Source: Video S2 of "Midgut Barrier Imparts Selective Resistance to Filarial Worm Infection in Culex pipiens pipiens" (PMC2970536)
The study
The authors feed two mosquito species, Culex pipiens pipiens (Iowa strain) and Aedes aegypti (Liverpool strain), on gerbils infected with the filarial worms Brugia pahangi or B. malayi. They then examine the microfilariae (first-stage larvae, swallowed with the blood) and follow how the parasite fares in each mosquito.

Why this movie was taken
It records the movement of microfilariae recovered from the Culex midgut; a companion video shows microfilariae from the Aedes midgut. Culex midguts were dissected 2–4 h after the blood meal and teased apart in cold Hank's balanced salt solution, and the worms were isolated by filtration. The caption says only Brugia; the paper used mainly B. pahangi. Single view, colour camera on a stereomicroscope (maximum magnification 70×); no fluorescent marker, and no stain is mentioned for the videos. Clips were edited for run time and sometimes cropped to one worm. No clock or scale bar; frame interval not stated.

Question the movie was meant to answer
How does a microfilaria taken from the Culex midgut hold its body and move?

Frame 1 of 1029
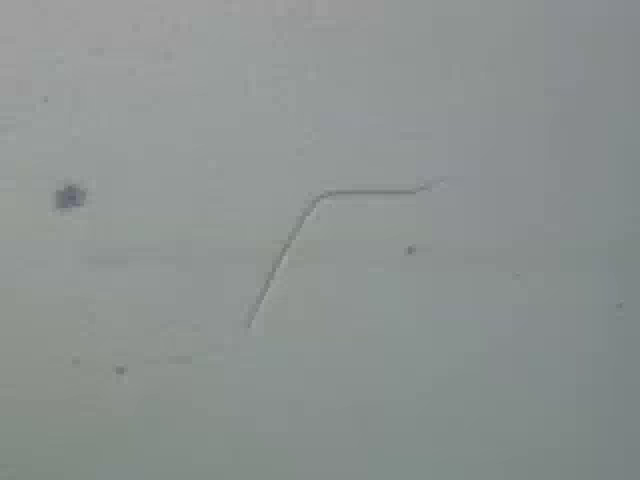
A single *Brugia* microfilaria lies in saline, taken from a *Culex* midgut a few hours after the blood meal. In nematodes like this one, a flexible cuticle encloses fluid-filled, pressurised tissue, and the body-wall muscle runs only lengthwise. Muscle shortening on one side bends the body, while cuticle and internal pressure resist and restore it. Alternating contractions, coordinated by the nervous system, normally send smooth waves along the worm. *Brugia* microfilariae also carry a loose sheath left from the egg envelope. In a susceptible mosquito they must cross the midgut wall and reach the flight muscles, so a working bending system matters. The movie asks whether a worm exposed to the *Culex* midgut still has one.

At this moment the worm holds one fairly sharp bend near mid-body, with two almost straight arms, rather than the several smooth curves of an undulating larva. That could be a passing strong contraction, or a local weakness in the body wall where bending concentrates; one frame cannot separate them, or show whether the worm is moving. One end continues as a much fainter, thinner extension, probably empty sheath or the tapering tail, but the resolution does not settle which, nor which end is the head.

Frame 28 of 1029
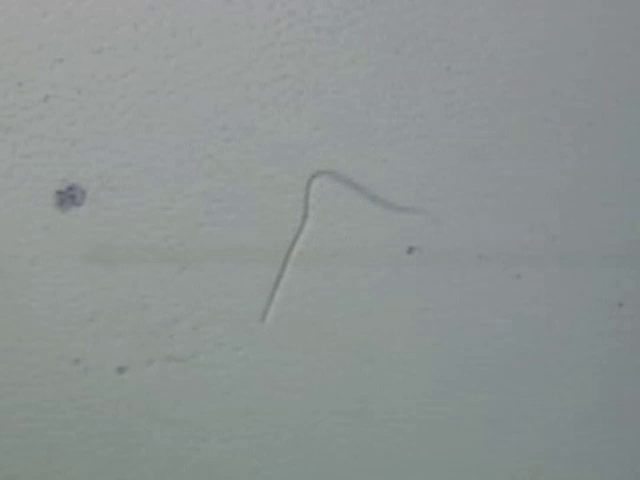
The microfilaria is moving: it tightens its mid-body bend, then largely holds the new posture. Most of the change comes early, as the arm with the faint end swings toward the other arm; later changes are slight. Surrounding particles stay put, which argues against stage movement, though particles stuck to the dish would not reveal a gentle current. The likeliest cause is body-wall muscle shortening on the inside of the bend, followed by sustained tone or a pause.

Shallower opposite curves now flank the main bend, so flexion is not confined to one point. They could be opposing muscle contraction or passive flexing against the fluid. The far half of the other arm stays nearly straight, and no wave travels along the body. A local weak spot remains possible, since bending is still sharpest at mid-body.

The swinging arm looks broader and softer, probably tilted out of focus, so its faint end need not be empty sheath or tail, as I suggested earlier.

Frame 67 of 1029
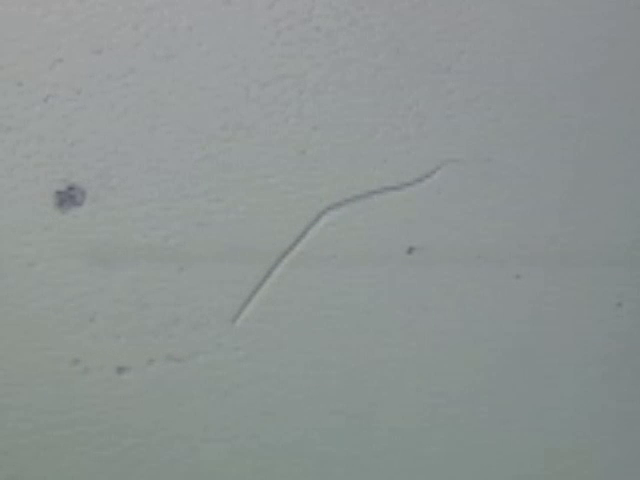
The microfilaria holds its tight bend almost unchanged for most of this interval, then opens quickly into a shallow angle and straightens a little further. Muscle on the inside of the bend probably relaxes, letting cuticle and internal pressure spring the body back; contraction on the opposite side could do the same. The slowing finish fits recoil but does not prove it. Because the clip was edited, a cut could exaggerate the abruptness, although the surrounding particles stay in place.

The remaining bend lies at about the same point along the body, an angle between two fairly straight stretches. The worm therefore opens and closes there like a hinge, with no travelling wave. This strengthens the case for a local weakness in the body wall, though repeated contraction of the same muscles remains possible.

The arm with the faint end is now sharper, supporting the earlier tilt, yet its thin extension persists, so empty sheath or tapering tail is plausible again.

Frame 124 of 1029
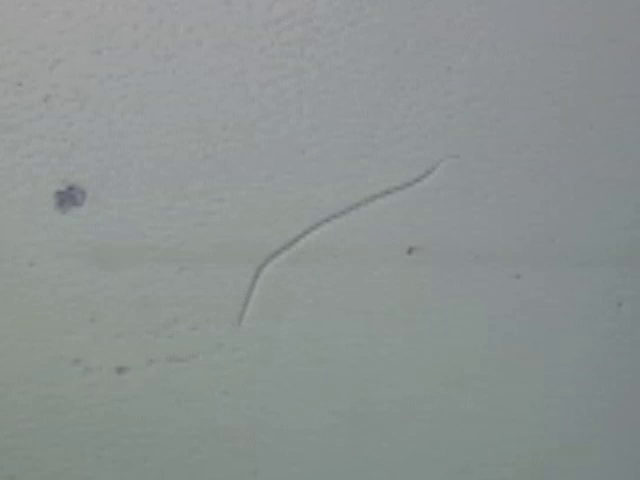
The microfilaria gives up its mid-body bend and flexes at a second place, about a fifth of its length from the end without the faint extension. The old angle first relaxes into a shallow, spread-out curve. The short end segment then swings quickly, and the new bend sharpens and is held nearly unchanged. Muscle shortening on the inner side of the new bend, followed by sustained tone, is the likeliest cause.

This corrects my single-hinge picture: the body can bend at more than one site, so one local weakness cannot explain the posture. Several weak points remain possible, as does patchy muscle activation. Both bends curve toward the same side, and the broad curve between them could mean that bending passed along the body, but no clear wave travels from end to end.

The worm barely changes position, and its other end keeps its shallow opposite curve. It can flex, but here that does not become progress.

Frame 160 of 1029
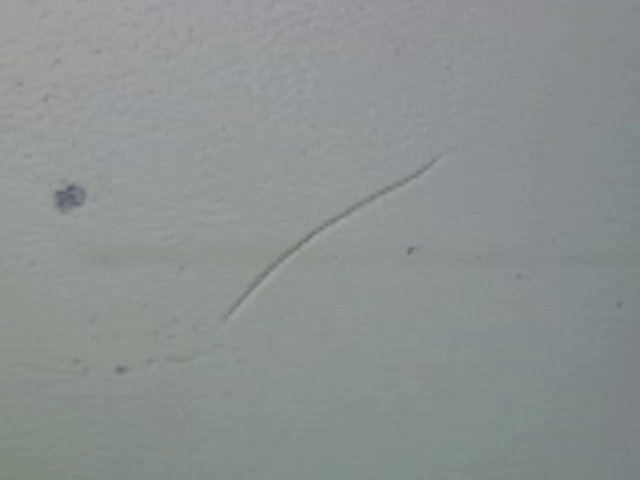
The microfilaria lets go of the bend near the end without the faint extension and settles into a smooth, shallow arc. The end segment swings outward most quickly at first, slows, and then barely moves for the second half of the interval. Probably the muscle on the inside of the bend relaxes and the cuticle and internal pressure straighten the body, with fluid drag slowing the swing. Active contraction on the outer side could also open it, but nothing overshoots into an opposite bend.

The sharp angle leaves no visible crease, so this site is not permanently kinked. A soft spot that folds only under muscle pull remains possible, as does patchy muscle activation. The gentle arc, with its shallow opposite curve near the faint end, may be close to the worm's resting shape.

No new bend starts and the worm stays in place, so flexing again ends in a pause rather than passing into a travelling wave.

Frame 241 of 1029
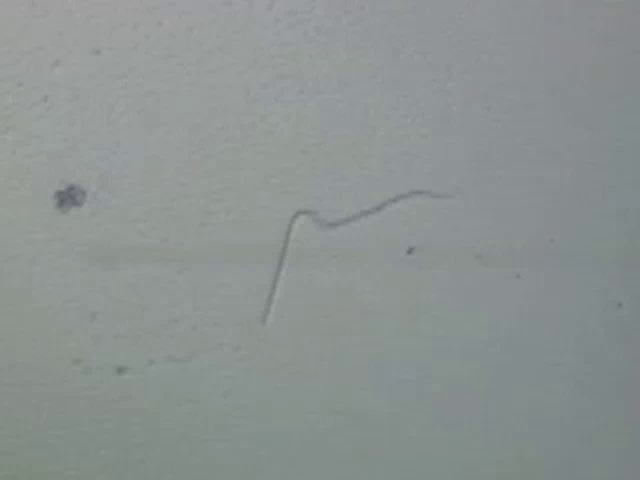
After resting in its shallow arc, the microfilaria contracts again and folds into three alternating bends. First the arc flattens and the curve near the faint end begins to reverse; then a sharp bend forms quickly near mid-body, with an opposite bend appearing right beside it, and the last part of the interval only tightens and holds the shape.

Elastic recoil cannot easily carry a relaxed body into strong alternating bends, so body-wall muscle on both sides is probably active and purely passive counter-flexing is less likely here. The sharpest fold now lies about two fifths of the body length from the end without the faint extension. The site that folded around frame 28, just past the middle, bends the other way instead, and so does the stretch near the faint end. All three sites have therefore reversed their sense together. Muscle activity could have switched sides at each, or the worm may have rolled half a turn about its long axis while contracting, as *C. elegans* larvae can do (PMC4099128).

Once formed, the bends sharpen where they stand rather than travelling. The long arm away from the faint end stays straight and swings as a rigid unit, while the ends draw closer without progress. Weak or poorly coordinated activation along the body could produce this, as could soft sites that fold under muscle pull.

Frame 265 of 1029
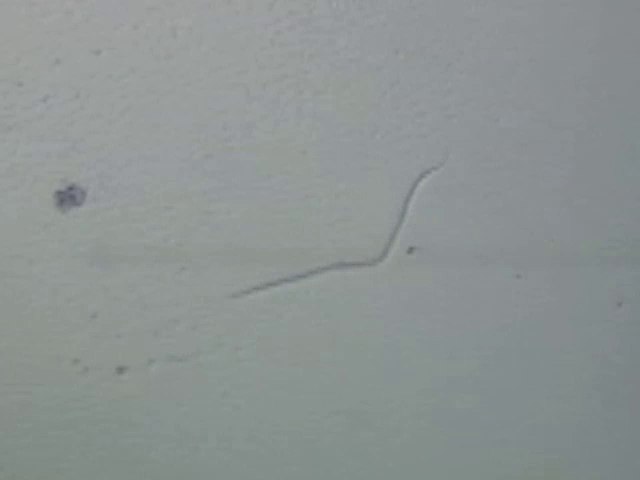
The microfilaria holds its three-bend posture for about half the interval, then suddenly lets go of one bend and keeps the others. The sharp bend opens almost flat, quickly at first and then more slowly, while the opposite bend just beside it, toward the faint end, stays at about the same angle and becomes the main fold. The shallow curve near the faint end also persists.

Muscle on the inside of the first bend probably relaxes, and cuticle and internal pressure straighten that stretch. The neighbouring bend outlasts it, so it was not simply a passive reaction to it. Separate muscle tone on the opposite side is likely, although a stiff or slow-recovering body wall could also hold it.

The fold has not travelled: both bends sit at roughly fixed points along the body, flanking its middle. The long arm swings as a straight unit, and the mid-body shift comes mainly from unfolding rather than wave-driven progress.

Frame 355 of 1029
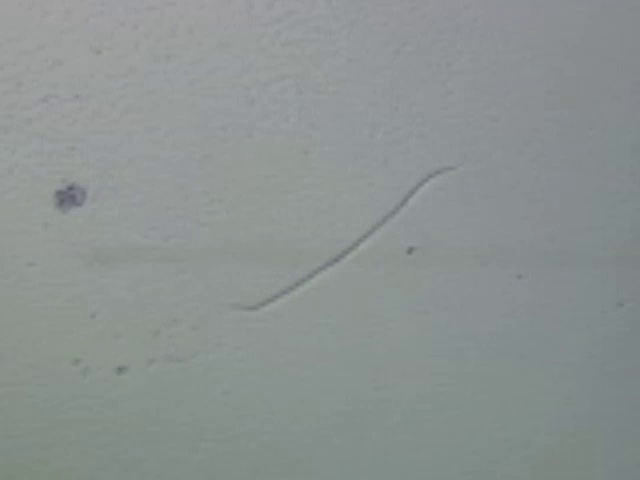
The microfilaria lets go of its main fold and then flexes the opposite tip, repeating the mid-body-then-end order seen around frame 124. The fold first tightens slightly while the neighbouring bend disappears completely, supporting its own active muscle pull. It then opens quickly and relaxes more slowly into a broad, smooth arc, probably as that muscle relaxes and cuticle and internal pressure straighten the body. No crease remains, so mid-body is not permanently kinked, though a soft spot that folds under load is still possible.

As the arc flattens, the last tenth or so of the body, at the end without the faint extension, curls toward the same side as the old fold. It sharpens, then holds with little change. New curvature there suggests local muscle contraction rather than recoil. The repeated order hints that activation may pass toward this end, but no bend visibly travels through the straight stretch between, and the worm gains no clear ground.

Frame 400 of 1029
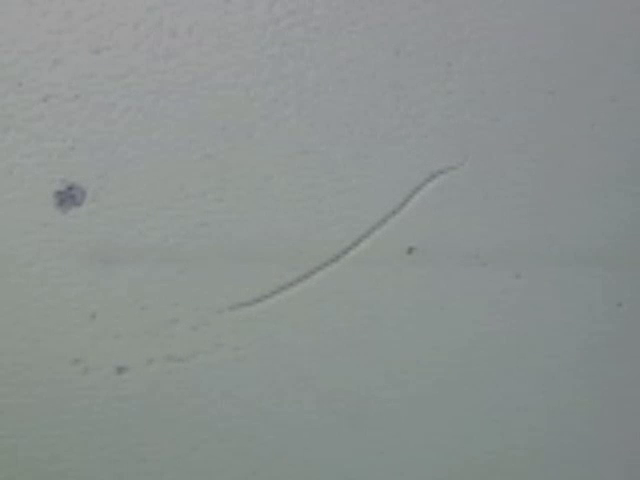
The microfilaria releases its tip curl and comes back to rest, completing the same sequence a second time: mid-body fold, bend toward the end without the faint extension, then a pause. The curl is held briefly, opens quickly into a smooth, shallow arc, and then the posture hardly changes for more than half the interval. Probably the muscle inside the curl relaxes and the cuticle and internal pressure straighten the tip, although a pull from the opposite side could do the same. The tip shows no clear overshoot and no lasting kink.

This arc is nearly a mirror image of the one around frame 160: the body bows the other way, and so does the small curve near the faint end. A shallow arc is therefore the usual shape at rest, but its direction is not fixed. The worm may have rolled over during the intervening burst, or some muscle tone or slow recovery may remain on the side that folded last.

The repeat suggests that the nervous system still produces an ordered burst of activity, but the burst dies out at the tip: no new bend follows, and the rest of the body stays almost where it was.

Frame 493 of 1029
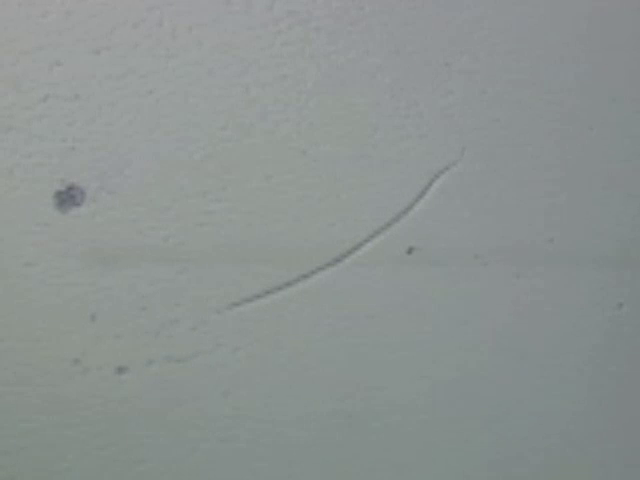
The microfilaria fires its tip again, without first folding at mid-body. The last tenth or so of the body, at the end without the faint extension, curls early toward the same side as before, holds, then opens back into the shallow arc and pauses. Muscle at this end can therefore probably be activated on its own, or in a late repeat of the earlier burst. That corrects my claim that the burst died out at the tip, and makes the mid-body-then-tip order look less fixed.

In the last part of the interval, activity moves toward the other end. The body next to the end with the faint extension becomes more arched and swings that end round, while the end segment itself keeps its opposite curve. Before the large contraction around frame 241 that curve reversed instead, so this is a different kind of start. It may still be the beginning of another burst, although no sharp fold has formed yet. The long middle stretch stayed nearly still while the tip flexed, so activity at the two ends is not visibly linked by a travelling wave, and the worm gains no ground.

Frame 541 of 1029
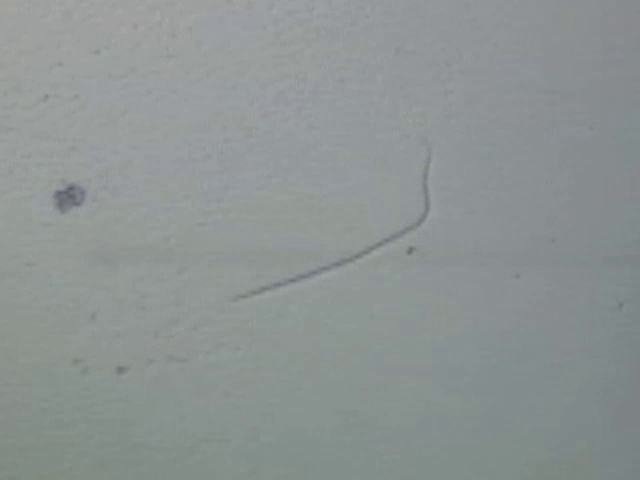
The burst suggested by the earlier swing now arrives: the microfilaria contracts into one rounded but fairly sharp bend, about a quarter to a third of its length from the end with the faint extension. After a brief near-pause the end segment swings round quickly, the bend tightens a little more, and the posture is then held almost unchanged for the second half of the interval. Muscle on the inside of the bend probably shortens and keeps its tone, since recoil would not carry the body away from its resting arc.

The bend sharpens where the body was already arched and does not travel. It lies nearer the faint end than the folds I described as mid-body, which weakens the idea of one fixed soft spot there, though several remain possible. Beyond the bend, the end segment keeps a slight opposite curve, but no strong opposing fold develops as it did around frame 241. The long arm mostly straightens and tilts slightly, so the contraction again produces no clear progress.

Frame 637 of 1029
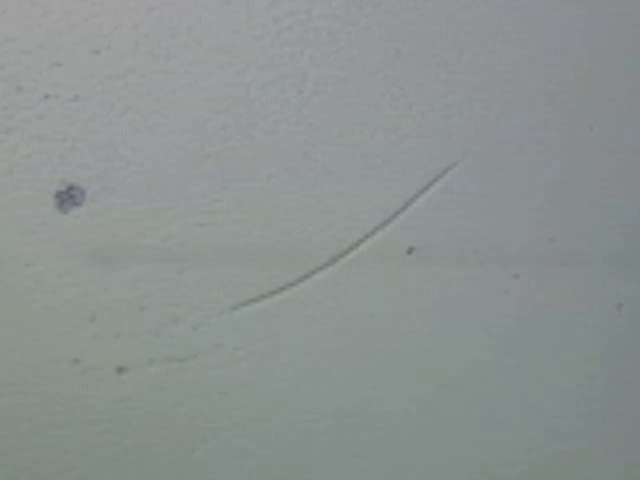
The microfilaria ends this burst by releasing its bend near the faint end and returning to a smooth, shallow arc. It holds the bend for about two fifths of the interval, opens it quickly, then straightens more slowly and nearly stops. Relaxing muscle and elastic recoil probably do most of this.

The end segment keeps its opposite curve while the main bend opens, and that curve fades only later. Fluid drag should make the tip trail the swing, yet the tip leans ahead of it, so muscle on the opposite side may still be pulling there, or the stretch may be slow to recover. Almost none of this curve remains at rest. It is therefore probably not a fixed part of the resting shape, as I had suggested, unless the worm has rolled so that the curve now lies edge-on.

No curl follows at the other end, which further weakens the idea of an ordered burst running along the body. The long arm barely shifts, and the worm gains no ground.

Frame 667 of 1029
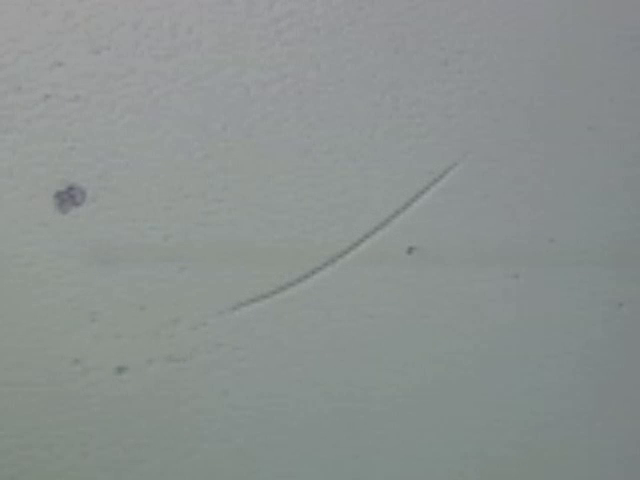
The microfilaria stays at rest. It holds the same smooth, shallow arc throughout, with no new bend at mid-body or at either end, and no change larger than the flicker between frames. The straightening that was slowing at the last note has therefore finished. The arc bows the same way as around frame 400 but opposite to frame 160, so cuticle elasticity and internal pressure probably set its shallow depth rather than its side. An even, low muscle tone along one side could also hold it.

The earlier bursts show that the muscle can still contract, so this stillness is probably a gap in activation rather than paralysis. The flexion at the opposite end that followed two earlier mid-body folds is still missing, which further weakens the idea of a fixed sequence. An undulating larva would be passing bends along its body, but this one works in separate bursts with quiet periods between them. Editing of the clip means the pause's real length is unknown.

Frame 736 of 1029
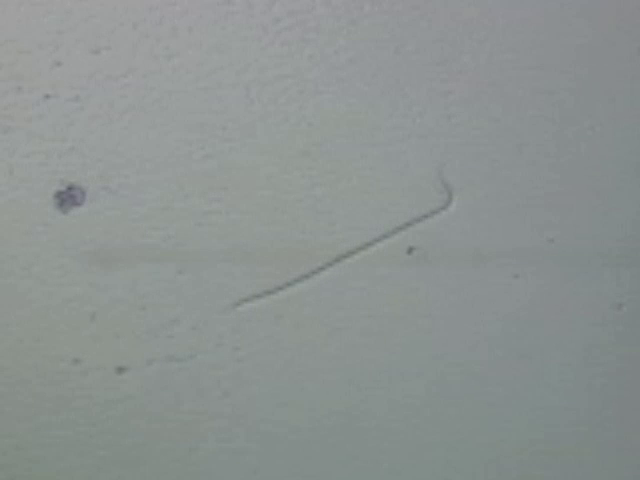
The microfilaria stays at rest for almost the whole interval, then contracts abruptly, folding sharply about a seventh of its length from the end with the faint extension. The pause was therefore a gap in activation, not paralysis. Muscle on the inside of the fold probably shortened quickly, since a body at elastic rest has no stored recoil to make such a bend. A cut could exaggerate the suddenness, though nearby particles hold their places.

The fold lies closer to this end than the last one did, so bending is not tied to the same spot; selective muscle activation fits better than one fixed weak point, though several remain possible. The last stretch again curves slightly the opposite way, by opposing muscle pull or fluid drag. It looks thin and faint, as a tapering tail or a tilt out of focus would.

The resting arc flattens as the adjoining body swings, perhaps partly in reaction to the tip's sweep. The far end hardly moves, so there is still no clear progress.

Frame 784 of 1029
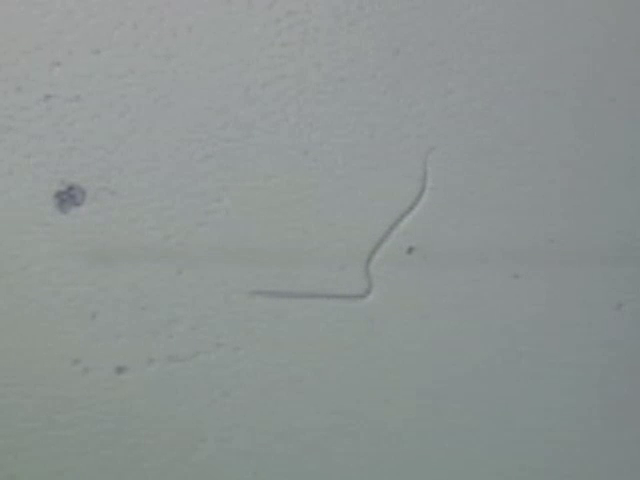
The microfilaria extends its burst from the end with the faint extension to mid-body, building a three-bend posture that is nearly the mirror image of the one around frame 241. While the end fold is held, a second bend appears about two fifths of the body length from the opposite tip, curving the same way, and quickly sharpens to roughly a right angle. An opposite bend then forms just beside it, toward the faint end. That bend persists after the swinging slows, so drag alone cannot hold it; muscle on both sides is probably active.

The end fold later opens quickly while the mid-body pair stays, so neighbouring regions contract and relax separately. Activation may spread from the faint end, but the stretch between the folds stays straight and no bend travels through it.

The mid-body pair returns to the sites used around frame 241, at similar angles, but each bend turns the other way. Either these places can fold to both sides, or the worm has rolled over and the same muscles are pulling again. Repeated sites keep local softness possible, alongside patchy muscle activation. The long arm swings as a straight unit, and the worm makes no clear progress.

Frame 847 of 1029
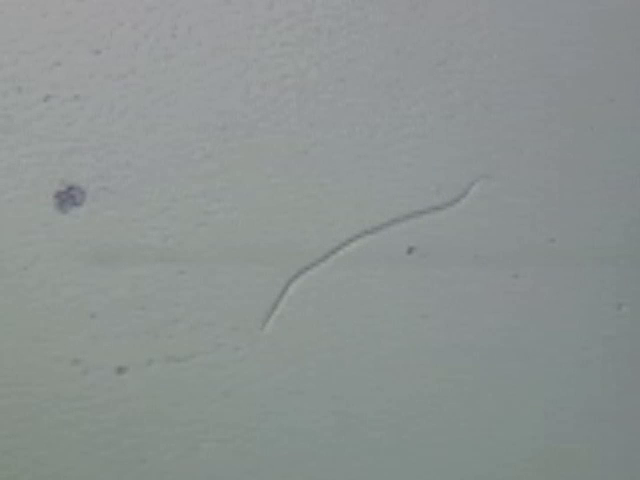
The microfilaria unfolds from mid-body in steps, then flexes near the end without the faint extension. The first sharp bend opens quickly and disappears, while its opposite neighbour holds as the main fold, as it did around frame 265. That fold stays nearly unchanged for much of the interval, so muscle on its inner side probably keeps pulling. It then opens into a broad arc, probably as that muscle relaxes and the body wall recoils. A new bend, curving the same way, next appears about a fifth of the body length from the tip; recoil alone would not produce it.

This is the third time a mid-body fold has been followed by bending near this end, so I discounted the sequence too far: ordered activation may persist, even though this end can also flex without a preceding fold. The stretch between is only gently curved and no sharp bend is seen crossing it, so any signal spreading along the body produces separate local flexions. A small opposite curve stays near the faint end, and the worm makes no clear progress.

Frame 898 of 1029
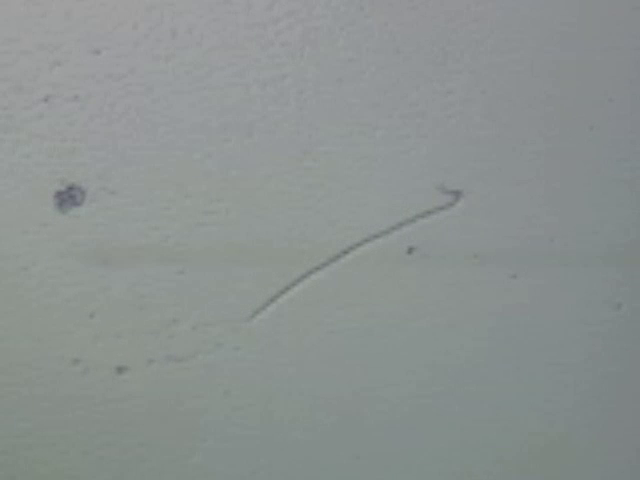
The microfilaria switches activity from one end to the other. It holds the bend near the end without the faint extension for about half the interval. In one quick step that bend then opens smoothly and the faint-extension end folds back into a tight hook, held almost unchanged afterwards. Relaxation and recoil probably account for the opening. The hook deepens the small opposite curve already there, so muscle on its inner side probably shortened; internal pressure would tend to straighten the body, not fold it.

The long stretch between barely bends, so no visible wave carries flexion across it. The near-coincidence could be coordinated activation or chance, and a cut here could hide a pause like those after earlier end bends.

The fold is about a seventh of the body length from this end, as around frame 736, which suggests a favoured site, through regional muscle activation or local softness. The last stretch again flares slightly the other way, and the worm still makes no clear progress.

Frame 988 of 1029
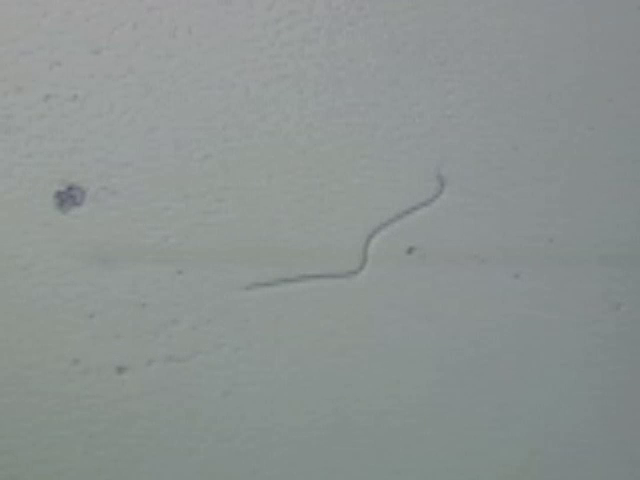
The microfilaria releases its end hook, pauses, then contracts again into three alternating bends. The hook is briefly held and opens quickly, probably by muscle relaxation and recoil, leaving a shallow curve near the faint end that persists while the body lies nearly still. The whole posture resembles the rest around frame 160, bowing the same way, and is close to the mirror image of the one around frame 400. Residual muscle tone could also maintain the end curve.

Late in the interval, two opposite folds appear abruptly, flanking mid-body, and the curve near the faint end tightens. Muscle on both sides is probably active, since recoil would not fold a resting body this way. A cut could exaggerate the suddenness, but nearby particles stay in place.

An end fold precedes this posture, as in the burst around frames 736–784, hinting at spread from the faint end; here, however, it mostly relaxed first, and no visible wave links the regions. The mid-body pair returns to the sites of that burst and turns the same way, which supports regional muscle activation or local softness. The long arm swings almost straight and the ends draw closer, again through folding rather than clear progress.

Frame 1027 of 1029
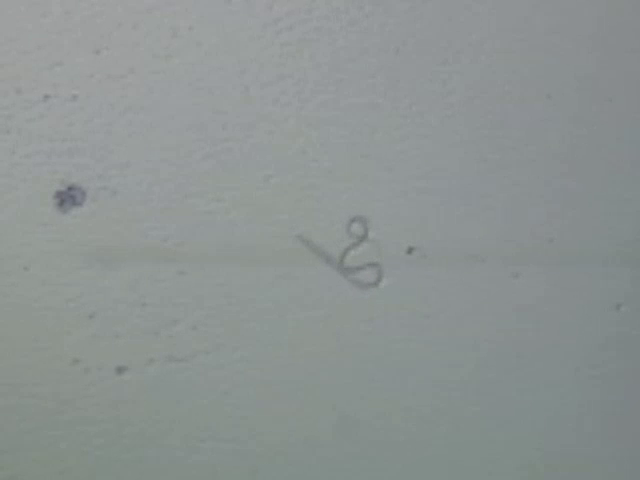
The microfilaria carries its three-bend burst into the tightest coiling of the movie. At first all three bends deepen together: the mid-body pair sharpens while the end with the faint extension folds furthest, closing into a loop whose tip crosses the body. After a brief slowing, the mid-body fold nearer the long arm tightens again, while its neighbour hardly changes, and swings that arm across the body; the coil is then nearly held. Muscles on alternating sides are probably active together, since recoil would open these loops.

The mid-body folds were already present before the end closed, and they deepened alongside it, so this burst does not fit simple spread from the faint end, as I had suggested. The bends are now rounded, which argues against a crease, though local softness remains possible. The long arm stays straight and blurs, probably tilting out of focus; it has flexed before, so its muscle is probably quiet or balanced.

The worm can contract strongly, yet these separate bends produce no travelling wave or clear progress. This clip alone cannot show that the *Culex* midgut caused it.

